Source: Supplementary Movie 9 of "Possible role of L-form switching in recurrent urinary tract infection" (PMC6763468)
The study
The authors look for L-forms (bacteria lacking a cell wall) in urine from older patients with recurrent urinary tract infection, and study patient E. coli isolates in culture media, in urine and in living zebrafish larvae.

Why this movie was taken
It follows individual bacteria inside a live host. Patient isolate E. coli ST144 carrying a plasmid for cytoplasmic YFP was made into L-forms in vitro with phosphomycin (an antibiotic that blocks cell-wall precursor synthesis), washed to remove the drug, and injected without antibiotic into the tail fin of wild-type larvae 3 days after fertilisation. Imaging followed overnight incubation. The panels are unlabelled: left appears to be the transmitted-light (phase contrast) view, right the YFP fluorescence of the same field. The paper says striations in the phase images are cartilage structures of the tail fin. Zeiss LSM 880, 63x oil objective, larvae kept at 33 °C. The text describes about 30 min of imaging; the file has 8 frames, with no printed clock or scale bar, and the frame interval is not stated.

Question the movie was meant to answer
What shape do the bacteria have in the larva after antibiotic removal, and does it change over time?

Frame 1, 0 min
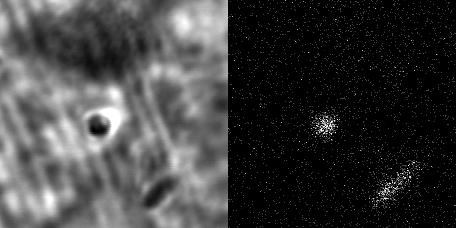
The system is *E. coli* ST144 living in the tail fin of a zebrafish larva. *E. coli* normally keeps its rod shape through a peptidoglycan mesh, which the MreB-guided machinery builds along the sidewall and which holds back turgor. Phosphomycin inhibits MurA, the first committed step in making wall precursors. Cells that survive without the wall are bounded by membrane alone, so they round up and depend on an osmotically protective environment. With the drug washed out, precursor synthesis can resume, and the movie asks whether wall-deficient cells persist in host tissue or rebuild themselves as rods.

After a night in the fish, both shapes are present. One bacterium is a compact sphere, as expected for an L-form, lying among the fin striations (cartilage according to the paper, though collagenous actinotrichia are also plausible in a larval fin). A second, nearby, is a straight rod. Both carry cytoplasmic YFP, which identifies them as the injected strain and suggests that their membranes still hold cytoplasm. The rod's YFP extends beyond its dark body, so part of it probably lies out of focus.

The rod may have reverted from an L-form or may never have lost its wall; one frame cannot tell. Shape also only implies wall status, since peptidoglycan is not labelled.

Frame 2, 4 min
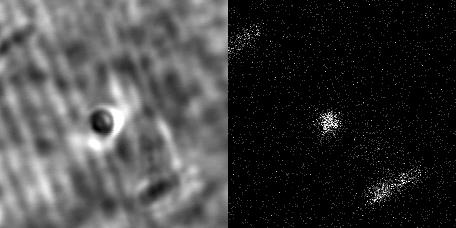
The wall-deficient cell is holding its rounded form. It still retains cytoplasmic YFP, so its membrane has probably not ruptured, which suggests the fin tissue is osmotically protective enough for a cell without a full wall. Its outline looks slightly larger and a little taller than wide, but the fin striations have also sharpened and the dark mass beside it has gone. A shift in focus or tissue position could therefore explain this, and it is not yet evidence of growth or elongation.

The rod keeps about the same YFP length but lies at a shallower angle, so it probably pivoted or was carried by tissue movement. Its signal dips faintly near the middle, perhaps two cells end to end, though the noise prevents a firm reading.

A third YFP-positive, elongated bacterium now lies across the fin from the rod. It most likely entered the focal plane or moved in, since four minutes is too short for a new rod to grow there. No sphere-to-rod conversion is visible.

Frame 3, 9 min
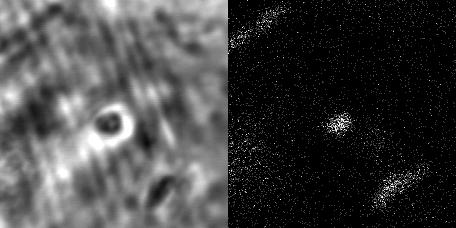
The wall-deficient cell remains compact and YFP-positive, so it has probably kept its membrane intact. Its outline is now slightly wider than tall and less regular, the opposite of the earlier frame. A cell bounded mainly by membrane deforms easily, and early wall rebuilding could also break its symmetry, but its bright phase rim and the surrounding striations changed too, so a focus shift may explain much of this. The reversal argues against steady elongation along the axis suggested earlier.

All three bacteria shifted the same general way, which points to fin movement rather than swimming. That shift brought more of the third into view, and it is not one continuous rod: its YFP falls to less than half between two segments lying end to end, probably two cells or a late division. The nearby rod's YFP no longer dips clearly at its middle, but it bends where the dark body ends, so two cells end to end remain possible.

A diffuse YFP-channel haze has appeared beside the striations; out-of-focus bacteria or host autofluorescence seem likelier than lysis, since no cell visibly burst. A separate faint patch, between the round cell and the rod, overlies a dark body and is probably another bacterium lying out of focus.

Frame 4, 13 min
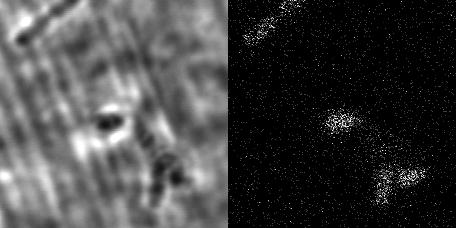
The wall-deficient cell is now clearly oval, and its YFP has lengthened by about a third along the same axis as its phase-dark body, extending the widening first seen at 9 min. Agreement between the two views makes a real change of outline more likely. If it is rebuilding peptidoglycan, guided sidewall synthesis could be narrowing the sphere toward a rod. However, the dark body has thinned more than it has lengthened, and the focal plane has shifted, so an already elongated cell tipping into view would look similar. Its two dark lobes do not establish division.

The nearby rod's place is now taken by two YFP-positive bodies meeting at an angle. This strengthens the idea of an end-to-end pair: daughters may have hinged apart at the earlier bend, though a second cell may instead have come into focus. The third bacterium is sharper in phase and keeps the clear YFP gap between its two segments, as expected for two daughters or a late division.

The YFP haze beside the striations has gone as they sharpened, supporting an out-of-focus source rather than lysis. The faint patch between the oval cell and the pair persists, again over a dark elongated body, so it is probably a further bacterium rather than spilled cytoplasm.

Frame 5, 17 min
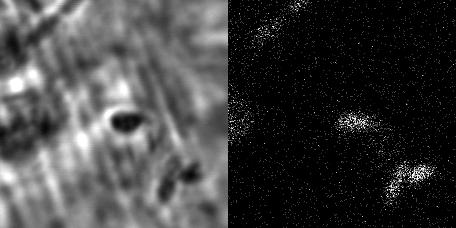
The wall-deficient cell holds its oval form and now tapers at one end. Its phase-dark body is longer than at 13 min, but its YFP length has hardly changed, so the two views no longer agree on elongation. The dark body is also no thinner, so this is not simple narrowing. Renewed wall synthesis could stabilise one axis, but the cell may also be deforming or tipping further into focus. Its two lobes have merged into one body, which weakens the case for division.

The paired bacteria still meet at an angle, their YFP now almost joined at the apex while phase shows two bodies. Hinged daughters remain plausible, though a chance contact would look similar. The third bacterium keeps the clear YFP gap between its two segments for a third frame, which supports two cells end to end. All shifted the same way, so the tissue probably moved again.

A granular, phase-dark mass has appeared beside the striations, extending farther than that shift explains, with YFP-channel haze over part of it. It could be a host cell, possibly a phagocyte, entering the plane; autofluorescence and engulfed bacteria cannot be distinguished.

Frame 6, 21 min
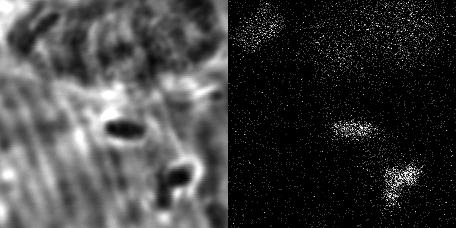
The wall-deficient cell now has a nearly rod-like outline with two similar ends, having lost the one-sided taper of 17 min. Its phase-dark body is longer, and its YFP band has lengthened by about a quarter at an unchanged width. This is lengthening along one axis, rather than a sphere being squeezed thinner. Rebuilt peptidoglycan, guided by MreB along the sidewall, would extend a cell this way. Yet a quarter in about four minutes is fast for growth. Cultured *E. coli* L-forms made with this drug were seen back as rods some nine hours after its removal (PMC7991099), so although the night in the fish allowed time, an already elongated cell tilting into the plane remains a serious alternative.

The paired bacteria keep their angle and stay in contact, with YFP joined at the apex, consistent with hinged daughters but not proof. The third bacterium's YFP has become a patch about twice a rod's width, while phase shows a sharp rod beside another dark body. At least two bacteria therefore probably lie side by side, perhaps the two segments after folding together.

The earlier granular mass has gone, and a larger one borders the bacteria from another side. It may be a host cell, perhaps a crawling phagocyte, though tissue movement could also explain it. Its diffuse YFP-channel haze suits autofluorescence; no engulfment is visible.

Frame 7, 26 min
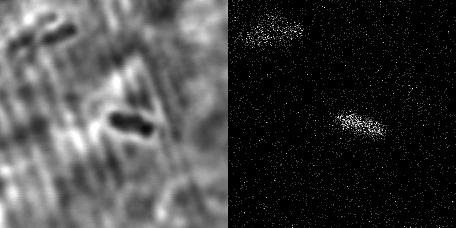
The formerly round bacterium now looks like a short rod. Its phase-dark body and YFP band are both longer than at 21 min, the YFP by about a quarter again, at an unchanged width and tilted together. Resumed peptidoglycan synthesis could be fixing one growth axis, but the gain over a few minutes is large for growth alone, and the cell's total YFP rose by about a fifth as well. Tilting or rising into the focal plane probably contributes. The cell bends near one end and is slightly indented. That could be an early constriction or uneven wall repair, but no septum is resolved.

The third bacterium is now a group: two phase-dark segments lie end to end, and a fainter third body with its own YFP lies beside them. The end-to-end pair fits recently separated daughters, but the extra body could be a neighbour coming into view.

The angled pair has vanished from both views, together with the faint patch beside it, while the tissue around them changed. They probably left the focal plane; lysis or removal by a host cell cannot be excluded. The granular mass has also gone, leaving no visible sign that it engulfed the reshaping cell.

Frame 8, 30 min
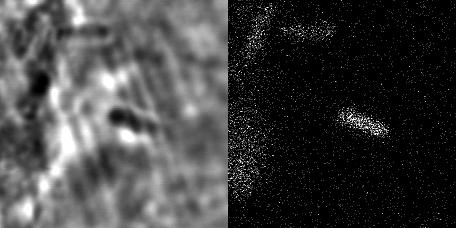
The formerly round bacterium ends the movie as a rod, and its elongation has paused: its YFP band is about as long as at 26 min and only slightly steeper. Its total YFP rose by about a fifth again with no gain in length, which suggests more of the cell entering the focal plane rather than growth. Its phase-dark body fades toward one end while YFP continues through it, so that end has probably dipped out of the phase focus rather than lost cytoplasm. The earlier bend shows no clear progress toward a septum. Sphere-to-rod change fits wall regrowth after phosphomycin removal, but reorientation remains a serious contributor, and peptidoglycan remains unlabelled.

One member of the third group now lies as a separate rod without a clear gap, farther along the fin although the reshaping cell barely moved. A second, oblique YFP streak about as bright lies where its companions were at 26 min, so these are probably the same bacteria now apart and turned. Local displacement or swimming could have parted them.

A granular mass has returned beside the striations with diffuse YFP-channel haze, perhaps a host cell. The streak runs along it, over dark elongated bodies, but whether any bacterium is inside it cannot be resolved. The angled pair, last seen on the other side of the reshaping cell, has not returned.

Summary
*E. coli* keeps its rod shape by building a peptidoglycan mesh that resists turgor. Phosphomycin blocks wall precursors, so surviving L-forms are held by membrane alone and round up. Once the drug is gone, synthesis can resume, and MreB-guided insertion can rebuild a sidewall.

After a night in the larval fin, one YFP-positive bacterium was still round at 0 min, while a neighbour was already a rod. The round cell stayed compact to 9 min, became oval at 13 min, tapered at 17 min and was nearly rod-like by 21 min. It lengthened further by 26 min and ended as a tilted rod at 30 min, its YFP about two and a half times as long as at the start. It kept its cytoplasmic YFP throughout, so its membrane probably stayed intact; if it lacked a wall, the fin was osmotically protective enough.

Other bacteria shifted or left view. An angled pair was seen from 13 to 21 min and was gone by 26 min. A third bacterium showed two end-to-end segments from 9 min, joined by another body at 26 min; its members seem to have parted by 30 min. Granular material, possibly host cells, came and went without resolved engulfment. Times are approximate.

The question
Both shapes are present after drug removal, and one bacterium appears to change from round to rod within about 30 min. The 0 and 9 min frames show the compact form, 17 and 21 min the intermediates, and 30 min the rod, with phase and YFP broadly agreeing.

The movie therefore answers the question for apparent shape but only partly for wall recovery. A rod first seen end-on and then tipping over could give a similar series, and focus and tissue position shift between frames. Three observations keep that alternative strong. The round cell was only about 1.2 to 1.4 times as wide as the final rod, whereas this strain's L-forms on osmoprotective medium (the paper's Movie 6) were roughly twice a rod's width. Its total YFP rose about 1.4-fold from 21 to 30 min, too fast for growth alone. And in the paper's division movie in a larva (Movie 10), a rod's place is taken in one frame by a compact, bright, round body, either a rod seen end-on or another cell. Only one cell shows the change, no wall label was used, and the rods present at the start cannot be shown to be former L-forms.

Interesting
First, narrowing and lengthening came at different times. The cell narrowed mainly between 9 and 17 min, then lengthened by about half by 26 min at nearly constant width. Growth along one restored axis would look like this, but the speed favours some tipping or rising into focus. Cultured *E. coli* L-forms made with the same drug were seen back as rods about nine hours after its removal, and only in narrow spaces (PMC7991099). The night in the fish allows that time, and confinement between fin fibres might help. Confidence is low to moderate. Rapid z-stacks with a fluorescent D-amino acid would measure volume and locate new wall.

Second, two bodies met at a fairly steady angle from 13 to 21 min, where a bent rod lay at 9 min. They could be hinged daughters, a chance contact, or one bent or branched cell with misplaced growth. Rods in Movie 10 also stay end to end at an angle over many frames, which favours hinged neighbours. Confidence is low to moderate. Membrane and FtsZ labels, followed over a longer time, would distinguish these.

Third, granular masses with YFP-channel haze appeared near bacteria at 17, 21 and 30 min. Similar rounded, granular bodies with haze cross the field in Movie 10, so they are probably host cells. They may be phagocytes, perhaps autofluorescent or carrying bacteria, so host clearance could act on recovering cells. Confidence is low. Larvae with labelled macrophages or neutrophils, plus uninjected controls, would test this.

